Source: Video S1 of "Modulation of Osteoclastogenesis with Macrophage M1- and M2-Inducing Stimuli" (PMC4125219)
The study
The authors culture RAW 264.7 mouse macrophages with RANKL, a signal for osteoclast formation, add either LPS/IFNγ or IL-4, and compare the multinucleated giant cells that form by fusion. They also use cytoskeletal drugs to ask what sets the shape of the RANKL + LPS/IFNγ giant cells.

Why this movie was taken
It is the live recording of the actin-drug test. Day 4 RANKL + LPS/IFNγ cultures are treated with cytochalasin D (1 µM), which disrupts F-actin assembly. The caption does not name the cell line, but the day 4 protocol is the RAW 264.7 one. It does not say exactly when the drug was added relative to the first frame. Single grey panel with no colour marker; the caption says epifluorescence imaging, but the frames look like transmitted-light relief contrast. One image every 4 min for about 21 h; the printed clock runs from 00:00:00 to 20:56:17. Each image appears to be stored twice in the file. Scale bar 50 µm.

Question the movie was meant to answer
Does disrupting F-actin assembly change the shape of these giant cells or the arrangement of their cytoplasm and nuclei, and if so, how and when?

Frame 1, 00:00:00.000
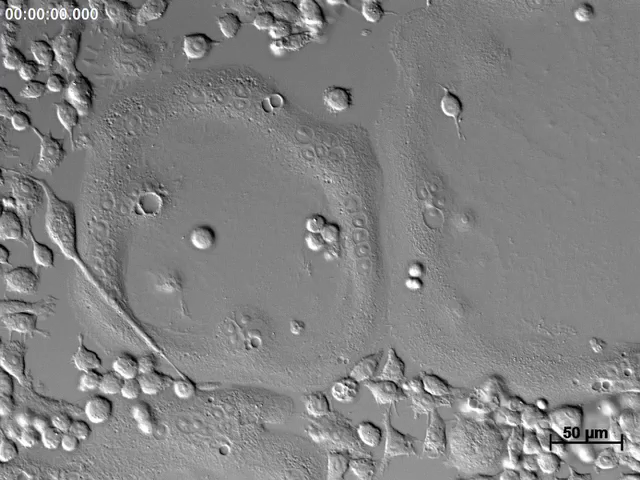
These giant cells are syncytia: mononuclear macrophages, driven by RANKL with LPS/IFNγ, have fused their membranes and pooled their nuclei in one cytoplasm. One nearly complete giant cell, about 200 µm across, dominates the field, with parts of others beside and below it. Its nuclei and granular, organelle-rich cytoplasm occupy a broad peripheral band, enclosing a smooth, almost featureless centre. That centre is probably a very thin sheet of cytoplasm, although relief contrast alone cannot exclude bare substrate. Small round cells and a vacuole-like body lie within or over it. Around the giant cells, unfused macrophages remain rounded, clustered or spiky, and one spindle-shaped cell stretches a long process along the giant cell's margin.

In osteoclasts generally, podosomes, which are actin-rich adhesions, form a peripheral belt that helps keep the cell spread, while microtubules help position nuclei. Cytochalasin D caps growing filament ends, so it tests whether continued actin assembly holds this flat form and ring arrangement.

At clock zero the giant cell is still broadly spread, with a continuous margin and an ordered nuclear band. I see no obvious collapse, so this frame serves as the starting reference, though drug timing is unstated and actin itself is unlabelled.

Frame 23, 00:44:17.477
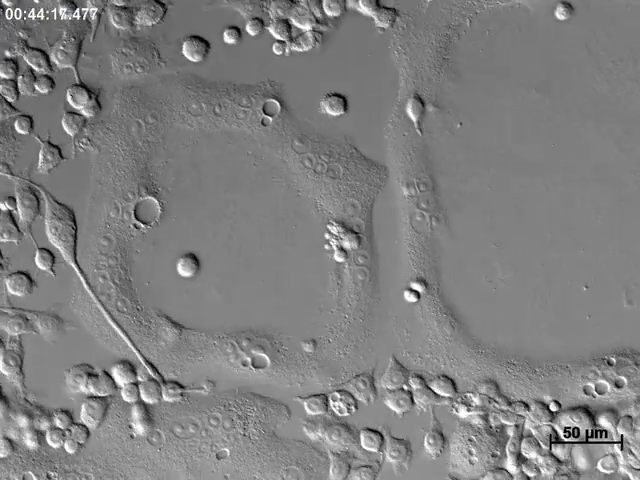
The giant cells are beginning to draw in their thin regions while keeping their overall ring plan, as expected if actin assembly helps hold them flat. In the neighbouring giant cell, a distinct inner edge appears by about 16 min and soon bounds a smoother, clearer centre. In the main cell, the inner border also sharpens, and the granular patch in its centre joins the lower band. Its outer margin pulls in only modestly, turning concave between corners toward the neighbour; residual contractile tension between surviving adhesions probably explains this shape.

These changes favour a thin central sheet that is thinning, or opening and retracting, although relief contrast cannot tell which. The nuclei stay in the band, so their arrangement has not yet collapsed. Several spiky macrophages become smoother and rounder, also consistent with actin loss, while the spindle-shaped cell keeps its long process, perhaps supported by microtubules. In the study's untreated recording, a giant cell also draws in its margin and sharpens a clear centre bounded by a nuclear band, so these early changes cannot be assigned to the drug.

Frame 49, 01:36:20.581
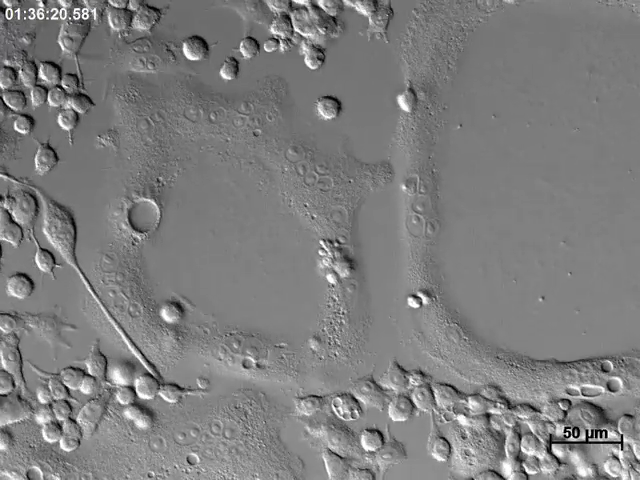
The main giant cell is slowly losing spread area, mostly from its outer rim. The upper and left margins draw in, and the concave bay facing the neighbour deepens until one corner remains as a blunt stalk. This is probably residual tension pulling thin cytoplasm away from weakening adhesions while a few attachments hold. The nuclei stay in the band, which moves slightly inward and narrows the clear centre, so the ring survives the early retraction.

The band is also changing inside. Its right limb fills with coarse vesicles, and the upper vacuole shrinks and disappears by about 01:28. A lower vacuole shrinks sharply in the last few minutes, perhaps by emptying to the outside. A round cell drifts to the inner border and stalls there as a faint line appears alongside, possibly a fold or edge of a thin central sheet.

Some small macrophages now show spikes, weakening my earlier suggestion of general rounding; some may be retraction fibres. The spindle cell is unchanged.

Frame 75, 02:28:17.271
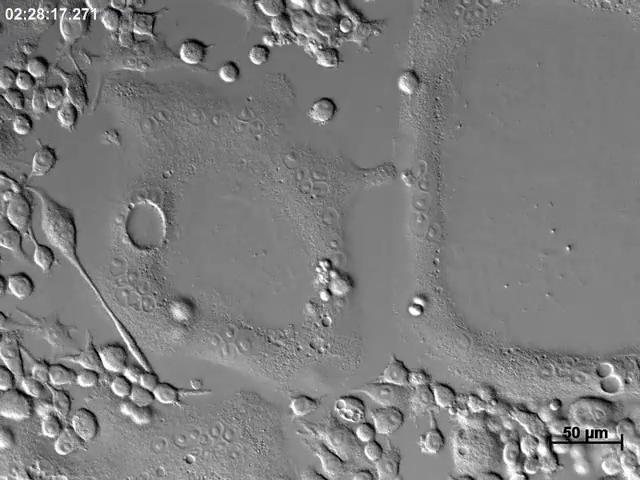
The main giant cell keeps retracting, and its ring plan is now starting to blur. Cytoplasm is drawn away from between the remaining attachments: the lower margin bows inward, and the corner facing the neighbour thins to a narrow stalk with a swollen tip, probably still anchored there. The left and lower nuclei shift slightly inward but stay grouped in the band. The band's inner edge loses definition as fine granules spread toward the centre. This fits shortening thin cytoplasm that crowds organelles inward, and favours a continuous central sheet over a hole.

Vacuoles are also remodelling. The left one enlarges steadily, with small vesicles around its rim, so vesicle fusion or fluid uptake may be feeding it. The right limb's many fine vesicles give way to fewer, larger ones. The lower vacuole had not finished emptying: it re-expands by about 02:00, then disappears by 02:08.

The neighbour keeps its narrow nuclear band and clear centre, so collapse is not uniform. The spindle cell's long process persists.

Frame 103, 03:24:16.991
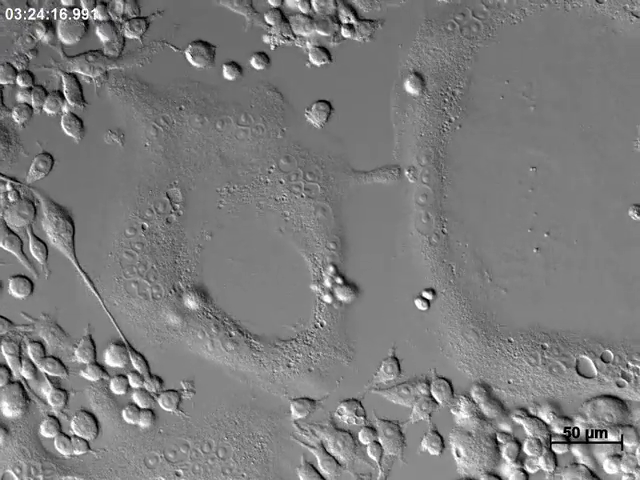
The main giant cell has rebuilt a tighter ring, so my earlier reading that its ring plan was blurring into collapse was premature. From about 02:56, coarse granules pack along the lower inner border, which then sharpens and rounds into a smaller oval, while granules and nuclei keep occupying the band. Organelles are probably being swept inward with the retracting cytoplasm until something excludes them from the centre. That could be an extremely thin sheet or the contractile rim of a true opening, so the sharp edge weakens my preference for a continuous sheet.

The left vacuole, after slow growth, collapses between about 02:40 and 02:56. This speed suggests discharge to the outside, though fragmentation into the small vesicles left nearby is possible. Nuclei then line up in an arc through the vacated space, so they remain mobile or passively carried.

The stalk toward the neighbour persists, so some anchorage holds. The neighbour's band now broadens into its clear centre, especially below, suggesting a delayed version of the same inward crowding.

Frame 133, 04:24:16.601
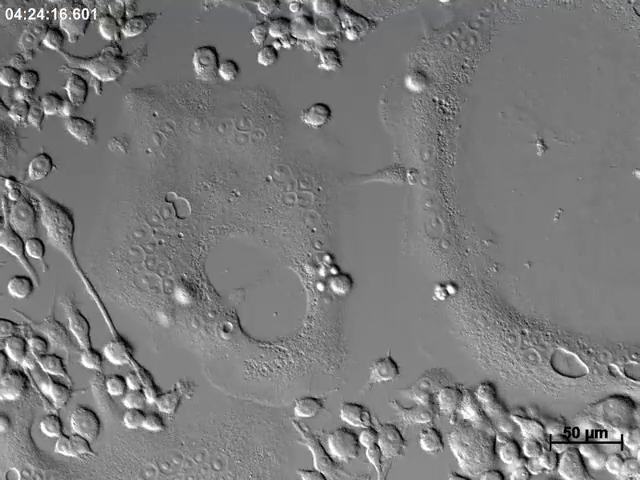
The giant cells are still extending membrane while their interiors reorganise, so retraction is not one-way. From about 03:52 the main cell pushes a thin, rounded sheet out from its lower margin, refilling part of the bay it had vacated, and the neighbour bulges a similar sheet toward it. Either enough actin assembly survives this dose, or internal pressure is pushing out cortex weakened by the drug; without labelled actin I cannot separate these.

In the main cell, the inner border softens as granules spread, then a smaller, round, sharp-edged clearing forms by 04:00. A second sharp edge appears beside it from about 04:12, and by 04:24 two rounded clearings abut along a faint seam of granules. Both are nearly as smooth as the bare substrate between the cells, which strengthens the case for openings in a thin sheet, though an extremely thin film inside a steep cytoplasmic edge remains possible. Nuclei stay outside them, in loose clusters.

The left vacuole regrows into a two-lobed form, probably by fusion. The neighbour's clear centre rounds up, and particles within it gather together, perhaps carried by a contracting thin sheet. The stalk thins toward the main cell but holds.

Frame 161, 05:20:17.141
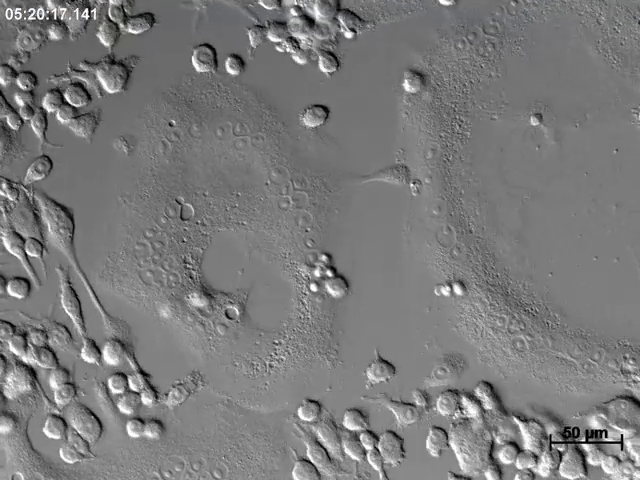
The giant cells show that their thin centres can open and refill within minutes, so simple irreversible tearing no longer fits. In the main cell, the upper clearing stays round, but granular cytoplasm covers the lower lobe by about 04:40. That lobe reappears sharply edged at 05:04, blurs by 05:12, and is visible with a softer rim at 05:20. Probably a very thin sheet repeatedly drains and refills, or a real aperture opens and reseals. In endothelial cells, such apertures close through actin-driven membrane extension, which would imply residual assembly here.

The main cell's angular upper margin rounds as its left corner withdraws, while nuclei hold their loose clusters. In the neighbour, the central particles coalesce into one body with faint lines around it, suggesting a wrinkled, continuous sheet. Its large lower vacuole collapses between 04:52 and 05:04, probably by discharge, and its outer bulge retracts.

The spindle cell's process fans out at its lower end from about 04:52, so some spreading persists.

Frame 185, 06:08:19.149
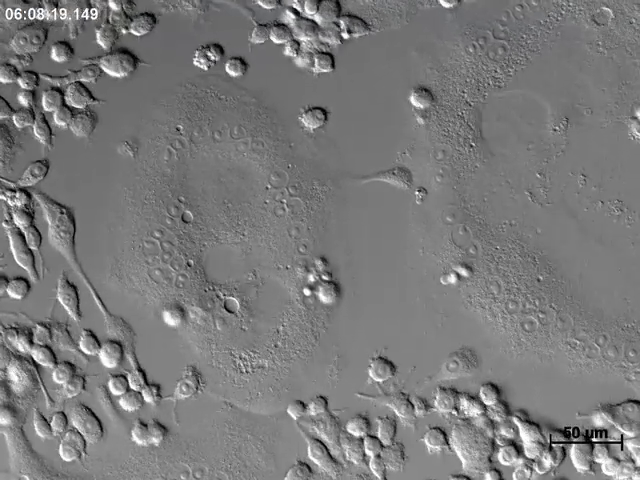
The giant cells are spreading organelles back into their clear centres, so the inner borders remain dynamic rather than simply contracting. At 05:28 the main cell's two sharp-edged clearings have joined, and a thin, beaded strand hangs between them from the upper rim. Such a strand would be left where two openings in one sheet meet, so it favours true apertures over simple thinning without proving them. Granular cytoplasm then advances from about 05:40: the right part softens and narrows while the left lobe stays round and sharp. Above them, a separate soft-edged, faintly granular patch forms between the upper nuclei by 06:08, probably cytoplasm that has lost its larger organelles rather than another opening.

The neighbour changes more: its dense band broadens and loosens, and nuclei below shift inward. Its central body fades while granular clumps appear across the centre from about 05:44, probably because cytoplasm is flowing or organelles are escaping their former confinement. By 06:08 a faintly rimmed, smooth, round patch lies beside the band, perhaps a newly opened or thinned region.

The main cell's two-lobed vacuole shrinks to one small vesicle by about 05:44. A bright round body moves from the clearing's rim outward past the nuclei, probably a macrophage on the surface. One isolated macrophage turns lumpy by 06:00, resembling apoptotic blebbing.

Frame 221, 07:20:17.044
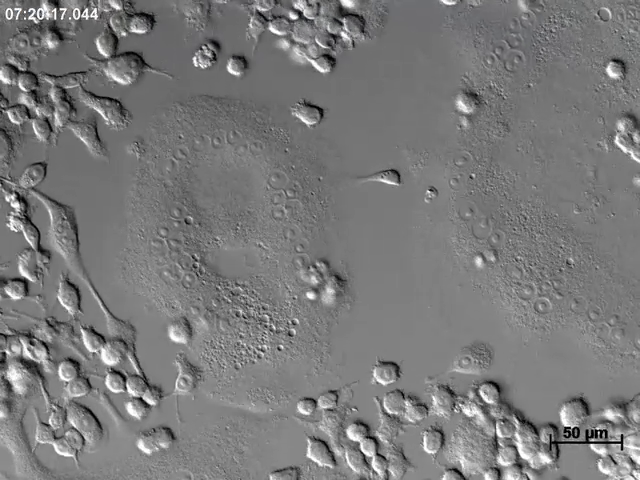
The giant cells are replacing their clear centres with organelle-rich cytoplasm, and the neighbour has now largely lost its ring. Its smooth, rimmed patch shrinks from about 06:20 and is gone by 06:44, while granules and some nuclei spread inward from the loosening band and the outer margin withdraws. This closure fits a thin sheet refilling or an aperture resealing.

The main cell first reopens its lower lobe, sharply edged by 06:32 and lined by coarse vesicles, then closes it from about 06:40. After about 06:56 vesicles flood that area, and the one remaining sharp-edged opening flattens. The softer, organelle-poor patch above it stays, ringed by the upper nuclei. The lower vacuole enlarges until about 06:56, then vanishes by 07:08. Fragmentation could feed the vesicle patch, but coarse vesicles were already present, so discharge remains possible. The nuclei still form a loose arc, so nuclear order outlasts organelle exclusion here.

The upper and left margins draw in further, and the stalk's swollen tip shrinks toward the main cell, probably as anchorage weakens. The spindle cell's long process persists.

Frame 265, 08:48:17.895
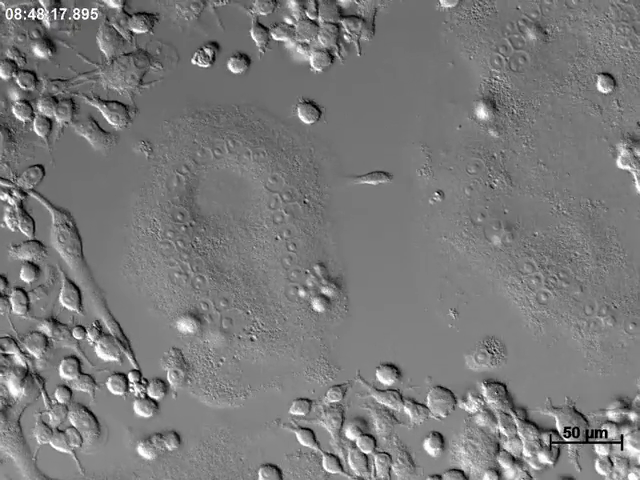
The main giant cell closes its last sharp-edged opening and is now organised around a softer patch. Granular cytoplasm covers the flattened opening by about 07:48. The oval that survives above it has a soft border and visible fine granules, so it is probably organelle-poor cytoplasm rather than a hole. Nuclei settle into a horseshoe around this patch and the newly filled area, single file along the right limb. This order may use microtubules, and does not seem to need unimpaired actin assembly or an open centre. The coarse lower vesicles thin out steadily, perhaps by discharge or digestion. The lower sheet withdraws mainly after 08:32, leaving a rounded lobe.

The neighbour keeps granules across its centre, with its nuclei in a loose diagonal chain.

The spindle cell's process thickens along its length as its lower fan narrows, suggesting cytoplasm moving into it. One macrophage near its tip breaks into beads from about 07:52, and another does so by 08:48, resembling apoptosis. Another macrophage flattens into a thin veil, so spreading persists. The "stalk" now looks spindle-shaped and may be a separate small cell or detached fragment.

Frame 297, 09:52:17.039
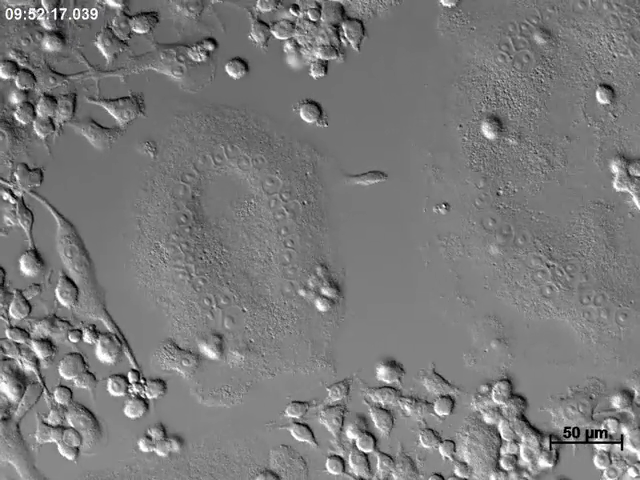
The main giant cell keeps its nuclear ring while organelles encroach on its organelle-poor patch. Nuclei close up into a neater horseshoe, almost single file along both limbs, and granules pack the left inner border and enter from the right, leaving a narrower, softer-edged clearing. The outer margin withdraws only slightly apart from its lower lobe, so the fast retraction has given way to slow remodelling. The neighbour keeps its diagonal nuclear chain and granular centre.

The spindle cell drains cytoplasm from its distal process toward its body: by about 09:20 the body ends in a broad wedge and the process beyond it is a thin strand. This reverses the earlier thickening, and microtubules may support the remaining strand.

Two small macrophages beside the giant cells flatten into granular sheets. The one below the neighbour does so by about 09:12. The other lies against the main cell's lower left edge, and its nucleus shifts within its own sheet toward the giant cell, reaching the near side by 09:52. Such close, broad contact could precede fusion, but neither nucleus has crossed yet. Elsewhere a macrophage extends toward a beaded, apoptotic-looking cell and meets it by 09:52, possibly to engulf it. Spreading therefore continues in some cells despite the drug.

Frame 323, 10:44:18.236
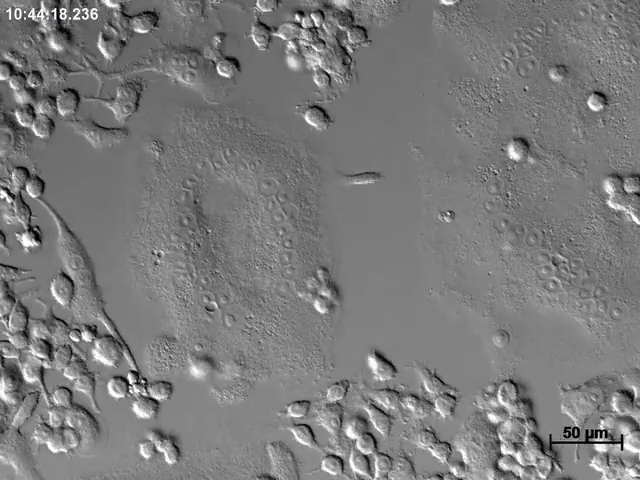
The main giant cell probably gains a nucleus by fusing with the macrophage flattened against its lower left edge. That nucleus reaches the shared border by 09:56 to 10:00, passes beside the round cell on the giant cell's surface from about 10:08, and a nucleus emerges in the giant cell's cytoplasm by 10:36. The sheet it left keeps its granules but shows no nucleus. The round cell hides part of this path, so a resident nucleus emerging there cannot be fully excluded. In untreated RAW 264.7 osteoclasts, fusion involves an actin-rich structure at the contact (PMC5550915), so enough actin probably remains here.

The flattened macrophage below the neighbour extends granular cytoplasm toward the giant cell, and a thin sheet links the two by about 10:24, leaving a round, nucleus-sized body within it. Fusion is possible, but I see no nucleus enter. The neighbour's upper facing edge creeps outward and its nuclear chain persists.

The main cell's horseshoe holds while granules narrow the clearing. In its left limb a cluster of small vacuoles forms by about 10:08, then shrinks; another appears beside the lower nuclei by 10:16 and enlarges, probably by vesicle fusion.

One rounded macrophage becomes lumpy by 10:36, resembling apoptosis.

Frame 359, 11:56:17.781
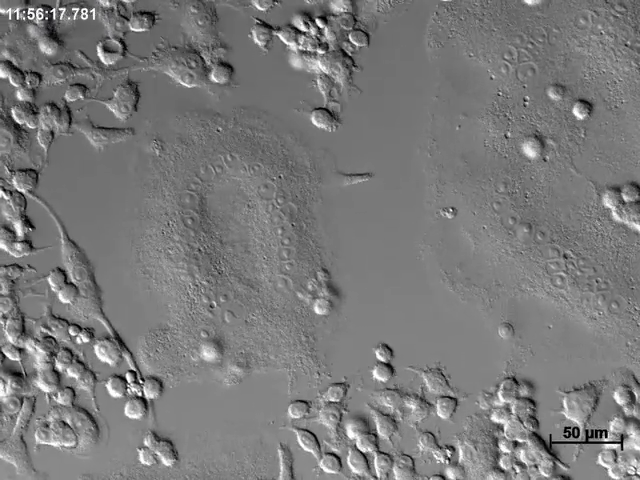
The system still has enough contractile actin for some macrophages to divide. The rounded cell against the spindle cell's flank rounds up further, elongates by 11:44 and is two touching daughters by 11:56; a cell below the main giant cell likewise becomes a pair by 11:44. Cytokinesis needs an actomyosin ring, and cytochalasin D commonly blocks it, so the drug's effect here is probably partial or fading.

The macrophage sheet that lost its nucleus now blends into the main giant cell: its granules remain as a patch in the lower left lobe, but the border around them fades by 11:56. This supports fusion, and means part of that lobe's apparent spreading is cytoplasm gained from the macrophage. The middle lobe withdraws while the right corner reaches toward the macrophages below, giving a straighter margin. The nuclear horseshoe persists around a narrow, soft-edged clearing, and the left-limb vacuoles shrink away.

The neighbour's facing edge becomes a broader, smooth, organelle-poor border, consistent with renewed lamellar spreading, and its nuclear chain persists.

The spindle cell's lower process regrows as a thin strand past the cell cluster from about 11:32. One macrophage becomes ring-like, probably around a large vacuole.

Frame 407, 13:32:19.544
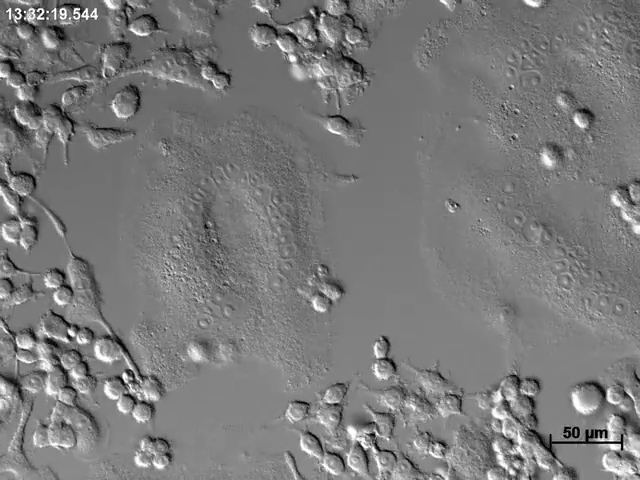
The giant cells push out thin margins locally, but the main cell does not regain its lost area, which has barely changed since 09:52 (about 25,000 µm² by outline). It extends a thin margin from its left flank and reaches further toward the macrophages below, while its lower edge curves inward between two lobes. Local protrusion fits a partial or waning drug effect. Coarse granules build up in its left limb and narrow the clearing to a slit, yet the nuclear horseshoe holds.

The nucleus-sized round body in the sheet at the neighbour's lower edge sinks from about 13:04 and is a low, blurred mound by 13:16. The sheet already runs into the giant cell, so this could be a late stage of fusion, but I see no distinct nucleus join; simple flattening or engulfment remain possible.

Cytokinesis continues: a cell in the cluster at the spindle cell's tip elongates by 12:44 and is a pair by 13:00. Meanwhile, a spread macrophage beyond the neighbour's lower edge rounds into a large sphere from about 12:44, either entering mitosis or detaching. The ring-like macrophage loses its vacuole.

In the last 16 minutes, the spindle cell's upper process thins beside the body, leaving a bead of cytoplasm beyond, probably as its body contracts.

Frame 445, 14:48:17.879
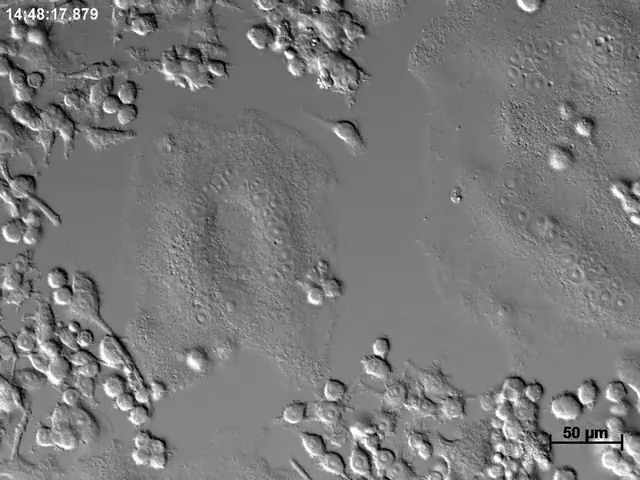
Cytokinesis is now producing several daughters per cell, so enough actomyosin remains to cut furrows. Beyond the neighbour's lower edge, the large sphere splits from about 13:40 into two unequal bodies by 13:48, which favours mitosis over detachment. Above the main giant cell, a rounded cell that had shown more than one nucleus becomes three similar bodies between 14:08 and 14:40. Beside it, a spread cell with several nuclei rounds up after 13:32, is a large sphere by 14:24, and splits into a cluster of many round bodies between 14:40 and 14:48. Multipolar division of multinucleate or polyploid cells, made by fusion or earlier failed cytokinesis, is probable; apoptotic fragmentation is less likely for the even-sized bodies, but not excluded.

The spindle cell's upper strand thins and breaks by about 14:24, leaving a blunt body and a rod-like remnant.

The main giant cell keeps its horseshoe as the left-limb vacuoles shrink and disperse. Its right margin spreads thinly, and the stalk shortens and disappears there, either absorbed or retracted.

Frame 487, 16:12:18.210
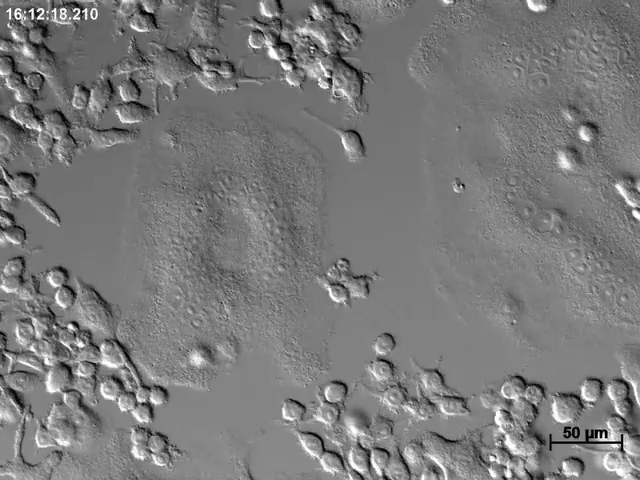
Macrophages that appeared to have divided into many daughters are spreading again, and cytokinesis now looks partly abortive. Above the main giant cell, the cluster of round bodies flattens by about 15:04 into one broad, granular, branching cell beside a smaller lumpy group. Nearby, two of the three bodies cut from one rounded cell join through a widening waist between 15:12 and 15:20 and become one larger cell, while the third stays apart. So I overstated multipolar division: some furrows regressed, as cytochalasin-weakened contractile rings would predict, although for the larger cluster overlapping daughters or blebs could look similar. Separately, the cluster of round bodies that has sat on the main cell's right margin since the start puts out spikes and moves onto clear substrate.

The main giant cell spreads its lower left lobe into a straighter edge, while its right flank and lower right lobe withdraw, so spreading is local. The nuclear horseshoe persists as granules shorten the clearing, and vesicles in the left limb appear and fade by 16:00.

The spindle cell's body broadens and slides along its lower process until it abuts the left lobe; I see no merged cytoplasm to indicate fusion.

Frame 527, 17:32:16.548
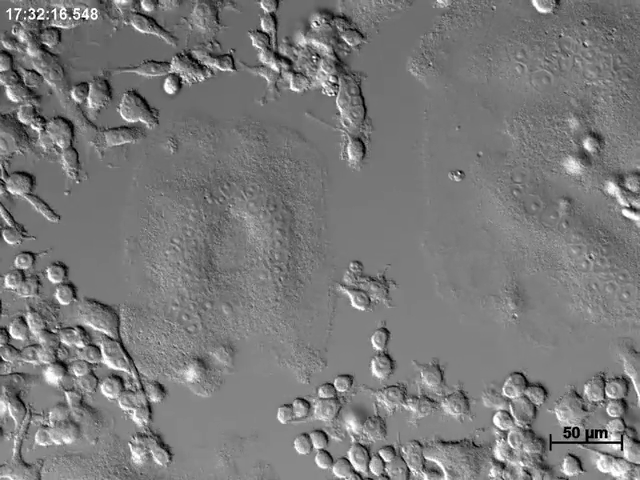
The main giant cell keeps its ring plan and even tightens it. Its nuclei draw into clearer columns along both limbs around the narrow clearing, whose border sharpens again by about 17:20, so organelle exclusion from the centre is still adjustable. Spreading remains local: the left lobe's straight lower edge shrinks to a rounded tip, while its flank fills in against the spindle cell, forming a straight contact from about 16:52. The boundary there stays distinct, so they have touched but not visibly fused.

Above it, the broad, branching macrophage contracts into a lumpy body with one long process by 16:52, so that spreading was transient. An adjacent elongated cell, probably multinucleate, lengthens until it meets a tailed macrophage by about 16:40; this could precede fusion, but a constriction remains.

Below, several single macrophages appear as close pairs by 17:32, probably fresh divisions. The neighbour's large vacuole shrinks, while its nuclear chain persists.

